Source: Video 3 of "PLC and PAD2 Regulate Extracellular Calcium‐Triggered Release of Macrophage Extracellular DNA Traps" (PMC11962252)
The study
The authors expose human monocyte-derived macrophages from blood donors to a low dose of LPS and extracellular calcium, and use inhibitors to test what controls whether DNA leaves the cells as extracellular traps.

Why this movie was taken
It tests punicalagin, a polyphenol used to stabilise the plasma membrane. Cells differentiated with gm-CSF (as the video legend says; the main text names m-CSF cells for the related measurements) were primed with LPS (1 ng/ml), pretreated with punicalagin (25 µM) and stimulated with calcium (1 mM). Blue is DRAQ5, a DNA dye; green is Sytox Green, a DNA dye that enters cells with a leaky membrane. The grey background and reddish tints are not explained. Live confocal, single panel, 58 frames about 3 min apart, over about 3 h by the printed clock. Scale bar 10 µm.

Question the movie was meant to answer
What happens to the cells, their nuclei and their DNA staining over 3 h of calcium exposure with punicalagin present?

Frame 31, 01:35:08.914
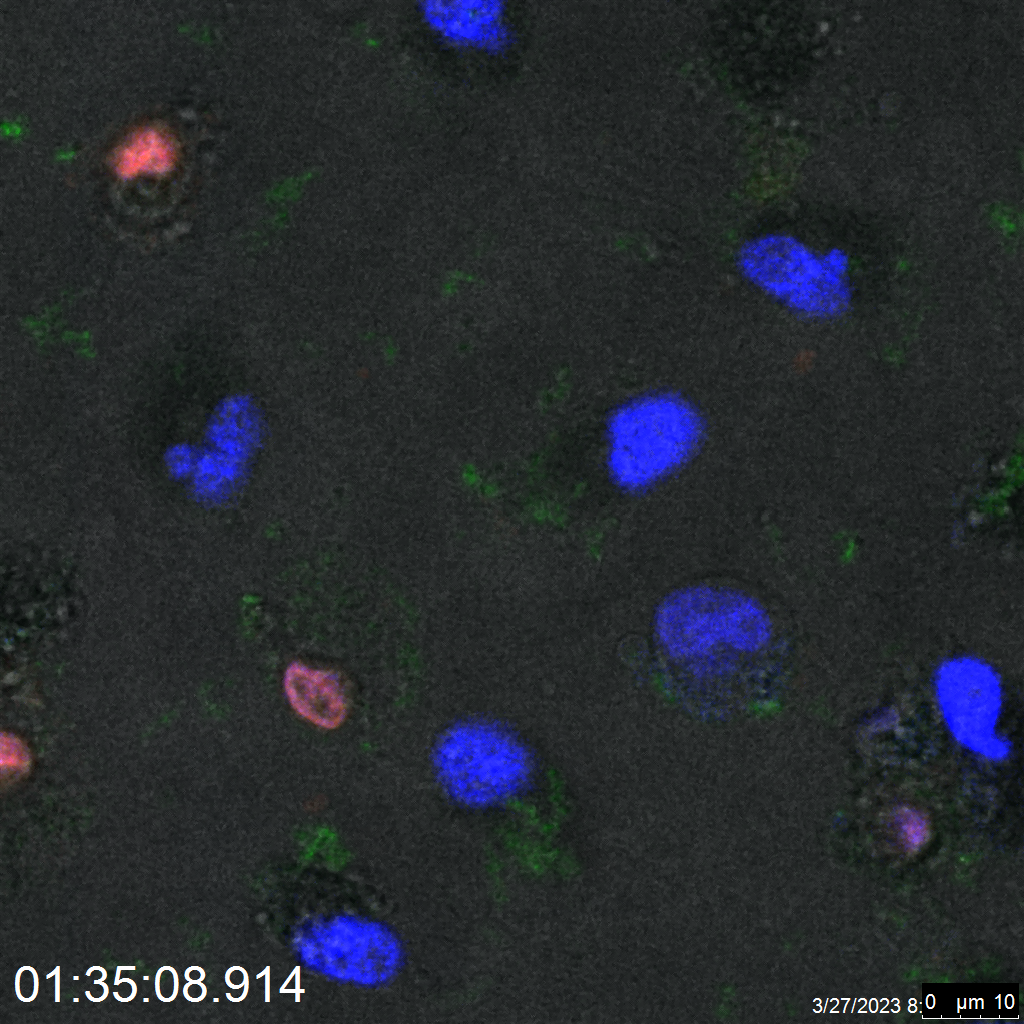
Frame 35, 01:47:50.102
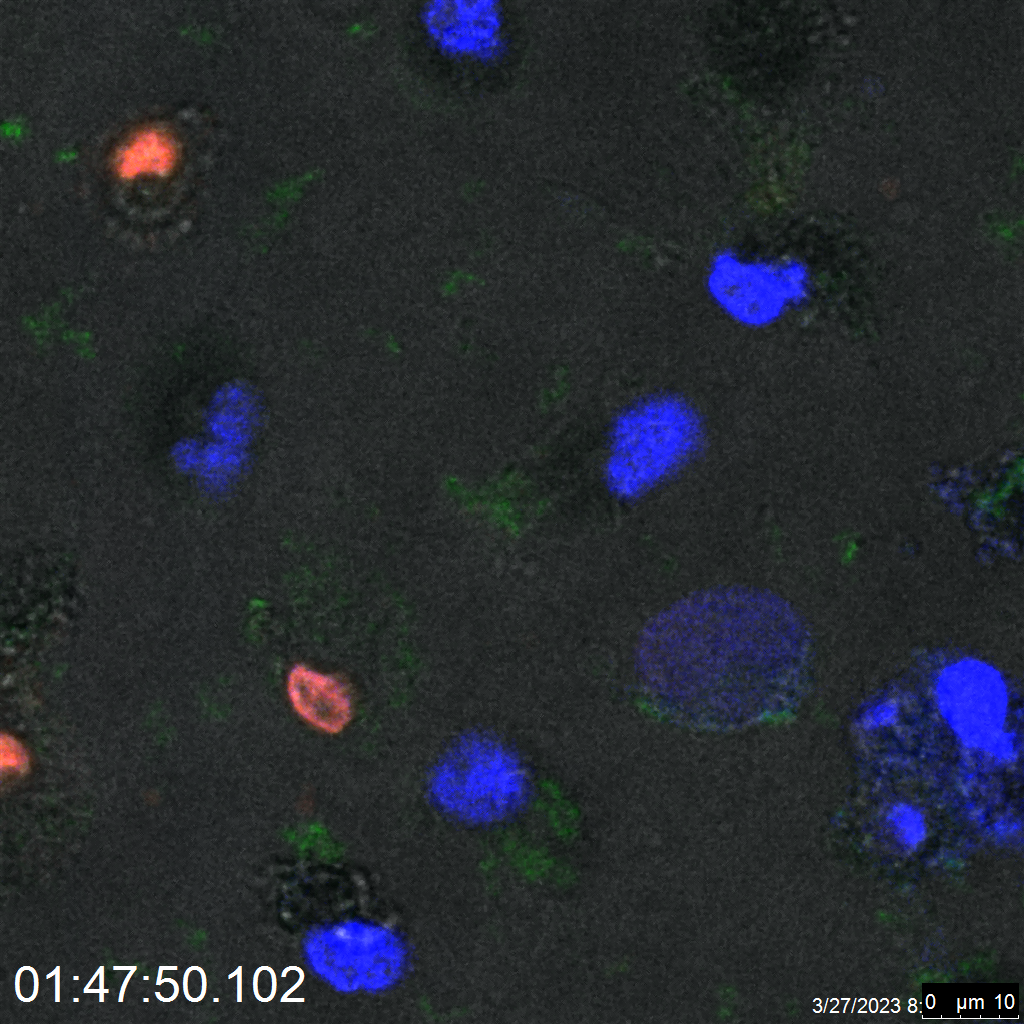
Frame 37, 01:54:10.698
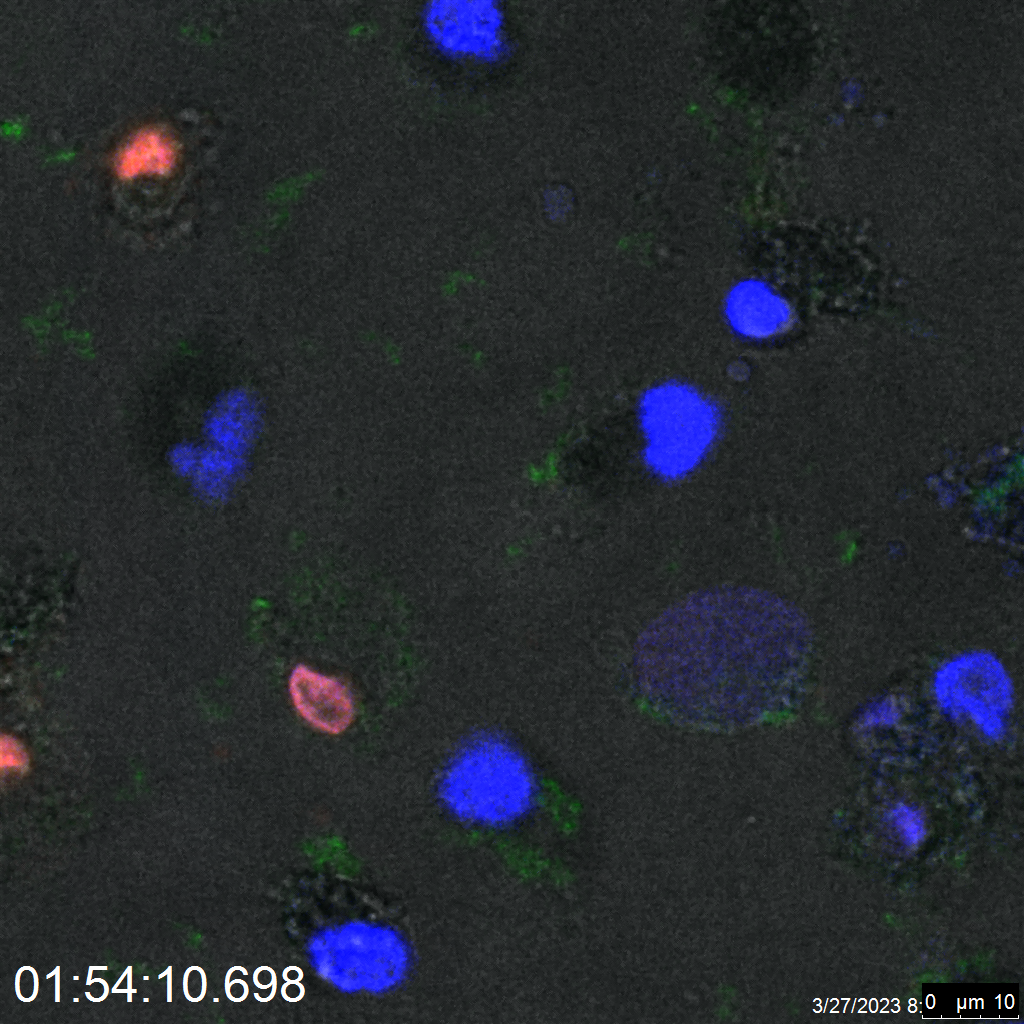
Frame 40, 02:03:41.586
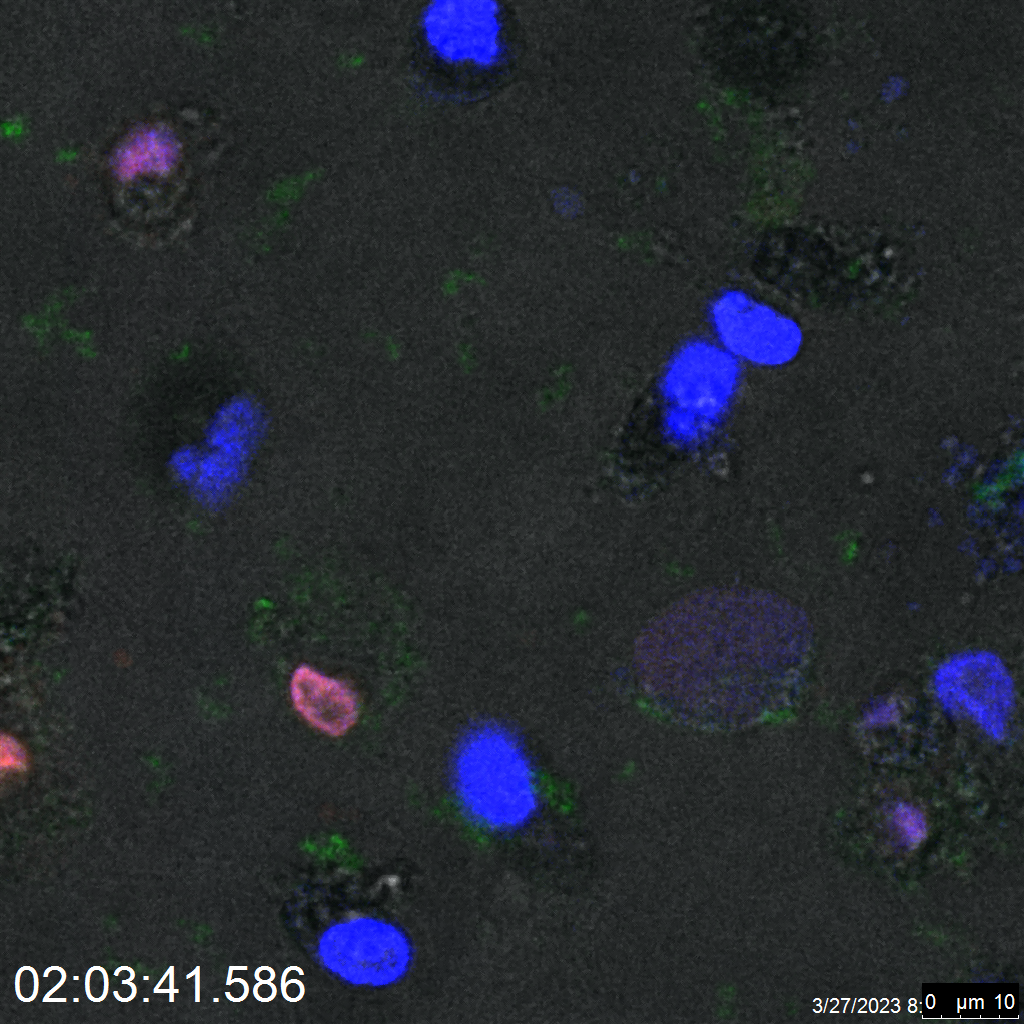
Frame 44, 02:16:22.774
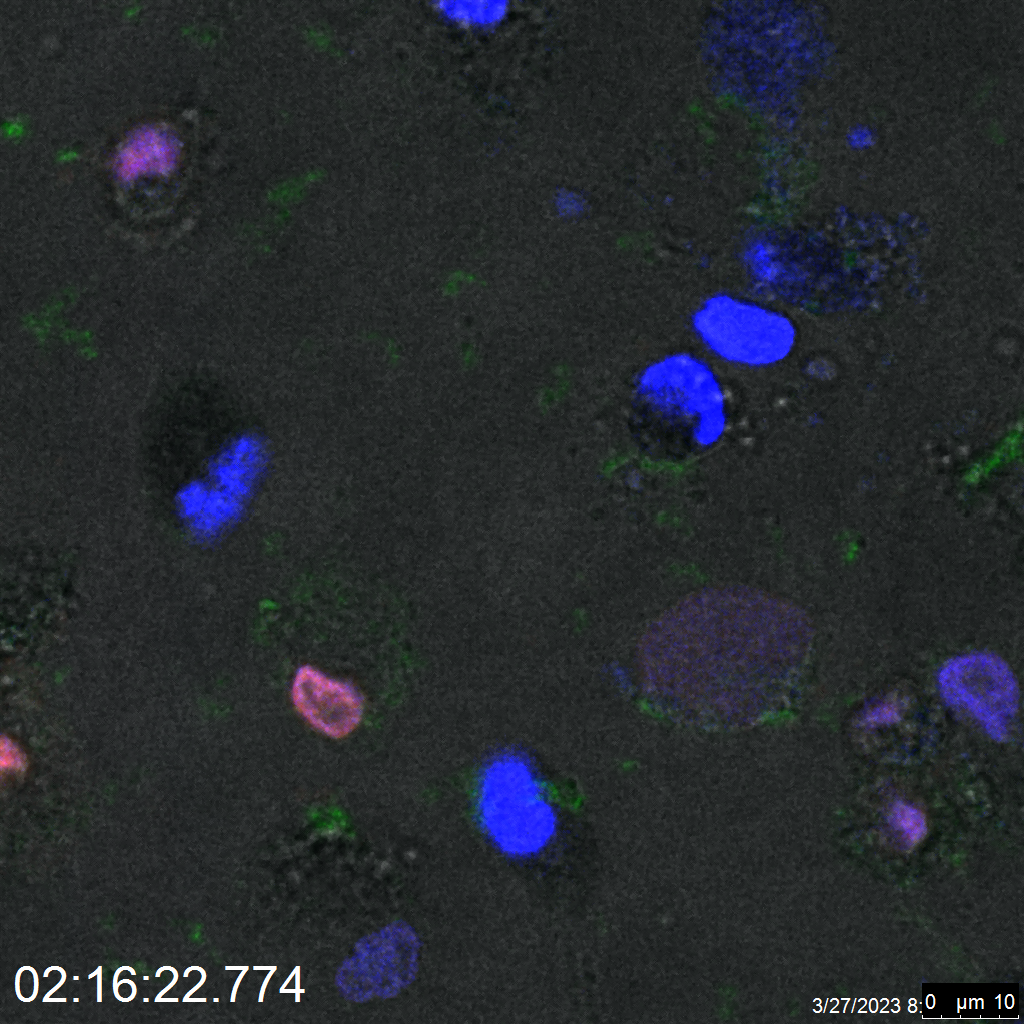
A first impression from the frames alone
Chromatin swells until it fills most of the former cell footprint, then stays behind a smooth edge for over an hour. Seen: after DRAQ5 flooding, this nucleus loses stain, widens from about 12 to 18 µm by 1:47, loses its mottling and indentation, then holds its size and edge to 3:00. A thin crescent of Sytox-channel granules that lay in the cytoplasm stays along one rim throughout. Known: in neutrophil trap formation, swelling chromatin ruptures the nuclear envelope and is then held by the plasma membrane until that bursts. Inference: the trapped granules suggest that chromatin has filled the cell body and is stopped at the plasma membrane or cortex. That would be a trap program halted just before release, as expected if punicalagin stabilises the membrane. Osmotic swelling of an intact nucleus, or flattening, could look the same. Only one cell shows it fully and there is no untreated control in this file.

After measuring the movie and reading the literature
Dying macrophage's DNA swells but stays in place
In one of seven dying macrophages in a movie with punicalagin, the DNA spread in about 20 minutes until it filled the old cell outline and then stayed there for over an hour, but one cell in the companion movie without the drug did much the same, so the hold cannot be credited to the drug.

The event is real, in 1 of the 7 nuclei that took the reddish tint. Left of the old cluster, a macrophage fills with DRAQ5, blebs and flattens at frames 30-32, and its bright nucleus pales. At frame 34 the nucleus is still notched and lies in the upper part of the cell. By frame 36 an even oval covers the old footprint. Its area goes from 87 µm2 at frame 30 to 193 at frame 36 and 214 at frame 58. Granules along the lower edge move outward once and then stay put, so the DNA spread into a rim already in place. A second nucleus doubles in area after changing colour; five end small. Part of the jump at frames 34-35 and the late brightening are shared with other dead nuclei, and the measured area dips when the stain is dim.

The interpretation is half supported. DNA that fills the cell body and stops at an edge is the best reading of one cell. That punicalagin makes it stop is untested here and is weakened by the movie without it. There, 1 of 16 Sytox-positive objects followed from frame 40 or earlier spread over about half an hour and then kept its size and a smooth edge for about 88 min; another levelled off later. That cell lies across the image edge. It admits Sytox while its DNA is held, so a fully sealed membrane is not needed in that cell. Whether the punicalagin cell leaks is inferred from blue loss and a weak red tint, which falls to about zero at frame 48 and is not explained in the Methods. The counts cannot tell whether the drug changes how often this happens.

What the barrier is, and whether the nuclear envelope breaks, is unknown: one plane, no membrane, lamin or histone marker. An intact swollen nucleus or simple flattening remains possible.

The paper says nuclei decondense before release without drug and plots bulk DNA release with punicalagin; in the parts I read it does not describe contained swelling. In neutrophils, swelling to the membrane with a delay before rupture is established (PMC6138659). In mouse macrophages punicalagin acts upstream of lysis (PMC6294780). What is left is a lead from one cell per movie: dye entry and DNA escape may be separable in macrophages.

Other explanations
1) Punicalagin stabilises the membrane and halts release (first reader). About 10%. For: drug present; DNA release and IL-1beta at baseline with it (Fig 5F, S4D); model figure puts punicalagin at DNA exit. Against: a similar hold without drug in 1 of 16 followed objects; only 1 of 7 here; lytic signs come before full spread; punicalagin acts upstream in mouse macrophages. With 1 of 7 against 1-2 of 16, different dates and different display, a modest drug effect cannot be excluded.
2) Osmotic swelling of an intact nucleus up to the cell edge. About 20%. For: smooth oval, even texture. Against: haze spreads over granular cytoplasm with no clear lower border at f32-35. No lamin marker, so it stays open.
3) Flattening of the corpse alone. About 15%. For: rim moves out and cell blebs at f31-32, blue falls ninefold. Against: rim is fixed afterwards while DNA area more than doubles.
4) Display, focus or bleaching artefact: cannot explain the shape change, but explains part of the f34-35 jump and the late brightening.

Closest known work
Nearest: PMC6138659 (opened; Neubert 2018). Neutrophil chromatin swells until it reaches the cell membrane, which holds it from about 82 to 116 min before rupture, with nuclear shape still recognisable early. Same: spread to the edge, then hold. Differs: neutrophils, labelled intact membrane, eventual rupture. PMC6294780 (opened): mouse macrophage nuclei round up and condense at pyroptotic lysis, and punicalagin blocks caspase-1 maturation, calcium influx and swelling upstream. PMC12308322 (opened): METosis in RAW264.7 cells with lamin B in the cytosol, no nuclear area time course in the passages read. PMC6817590 (opened): in neutrophils, decondensation gives larger, dimmer Sytox areas. PMC7132277 could not be opened. Left as new: only a long hold, about 70 min or more, seen in one human macrophage per movie, at least one of them Sytox-positive.

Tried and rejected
First regions for dead nuclei were misplaced by the montage label offset; redone in a check and the first set ignored. Red as a clean death stain: rejected, it fades and blue returns in dead nuclei late in the movie. Late brightening as a DNA change: rejected. Edge sharpness as a test of containment in Video 2: failed, the clearly contained cell (0.090) lies inside the range of the others (0.043-0.118). Contained-against-spilled rates between movies: counts in a check are too small, and several Video 2 objects are merged or cut by the frame. Literature searches found no matching macrophage report; open papers only.

